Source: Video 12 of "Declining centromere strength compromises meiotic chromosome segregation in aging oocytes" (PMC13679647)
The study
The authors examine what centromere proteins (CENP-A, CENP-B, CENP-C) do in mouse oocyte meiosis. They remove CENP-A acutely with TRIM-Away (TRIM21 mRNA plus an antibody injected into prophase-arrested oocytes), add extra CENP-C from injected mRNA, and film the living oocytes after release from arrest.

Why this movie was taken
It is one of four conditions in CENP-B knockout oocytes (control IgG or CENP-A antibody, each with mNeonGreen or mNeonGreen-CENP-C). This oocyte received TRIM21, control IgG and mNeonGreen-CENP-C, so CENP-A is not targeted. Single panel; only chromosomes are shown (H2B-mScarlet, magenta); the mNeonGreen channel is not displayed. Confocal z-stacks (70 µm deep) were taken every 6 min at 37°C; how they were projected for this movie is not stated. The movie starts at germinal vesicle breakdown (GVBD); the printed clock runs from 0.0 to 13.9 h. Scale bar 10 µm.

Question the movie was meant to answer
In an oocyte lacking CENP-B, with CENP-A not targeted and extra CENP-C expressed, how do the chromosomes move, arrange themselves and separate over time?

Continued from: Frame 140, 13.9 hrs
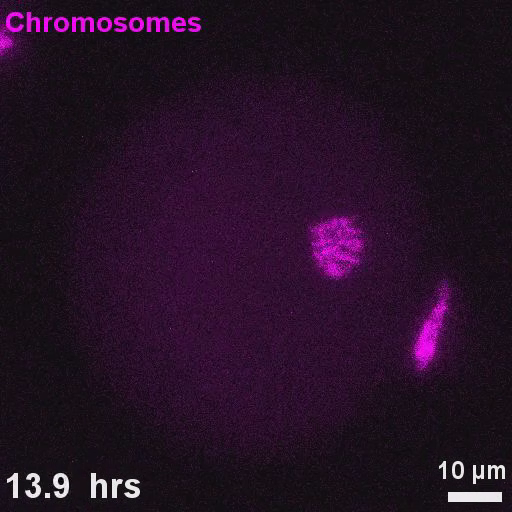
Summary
A mouse oocyte must pair, align and halve its chromosomes on a spindle built without centrosomes, using kinetochores assembled on CENP-A and CENP-C. In this oocyte, which lacks CENP-B, H2B first marks a broken ring of condensing chromatin at GVBD (0.0 h). Individual bodies emerge by about 1.4 h and spread, regroup and loosen repeatedly until about 5.5 h, probably as attachments are made and corrected. Stray bodies appear to rejoin each time. A compact plate forms by 5.9–6.2 h and moves toward the cortex, probably carried by the actin-driven spindle. From 6.6 h the group looks wider and rounder, but its length stays near 14 µm, as a plate on a tilting spindle would. Homologs part at 9.2–9.3 h and stop separating about 24 µm apart by 9.8 h. From 9.4 h the faint cytoplasmic signal bulges around the cortical set, and by 9.6–9.8 h it outlines a forming polar body. The retained set stays condensed, resolves into probable dyads by 10.9–11.2 h, and remains unsplit at 13.9 h, consistent with metaphase II or late prometaphase II.

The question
The movie answers this partly. With CENP-A not targeted and CENP-C added, this CENP-B-null oocyte moves its chromosomes from a scattered prometaphase (1.7–5.5 h) to a tight plate (6.2 h). It separates them abruptly into two sets at 9.2–9.3 h, with no visible bridge or laggard from 9.4 to 9.8 h, and gathers the retained set for meiosis II (11.2–13.9 h). Alignment is less clear between 6.6 and 9.1 h, because tilt and real loosening cannot be fully told apart. Chromosome counts, kinetochore attachments and final polar body closure are not shown. The CENP-B-null oocyte without extra CENP-C also aligns and divides at a similar time (anaphase near 8.7 h), but one oocyte per condition cannot tell what CENP-B loss or extra CENP-C changes.

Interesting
First, about 3 h pass between the first compact plate (6.2 h) and anaphase (9.2 h). This need not be a delay: the CENP-B-null oocyte without extra CENP-C also holds a plate for about 3 h, and in other mouse oocytes proteolysis leading to anaphase is only beginning at about 6 h after GVBD (PMC6168559). Whether attachments are still being corrected in this time is open. Confidence is moderate; labelled microtubules, Mad2 and a securin reporter would show it.

Second, between 10.9 and 11.2 h the cortical set narrows and brightens as the retained set resolves into separate bodies. Rising CDK1 activity might condense both, perhaps through a still-open midbody. Confidence is low, since tilt could explain the cortical change, and a second narrowing at 12.6–12.8 h coincides with the polar body shifting; membrane dye, photobleaching across the bridge and a CDK1 sensor would test it.

Third, the retained chromosomes drift inward late: their nearest point goes from about 5 µm inside the visible oocyte edge at 12.2 h to about 8 µm by 13.8 h, whereas it stays near 5 µm in the CENP-B-null oocyte without extra CENP-C. Meiosis II spindles are normally held close to the cortex (PMC8448345), so anchoring may be weak. Confidence is low, because the cortex could be near in depth; three-dimensional distances, with actin and Arp2/3 imaged in control oocytes, would decide.

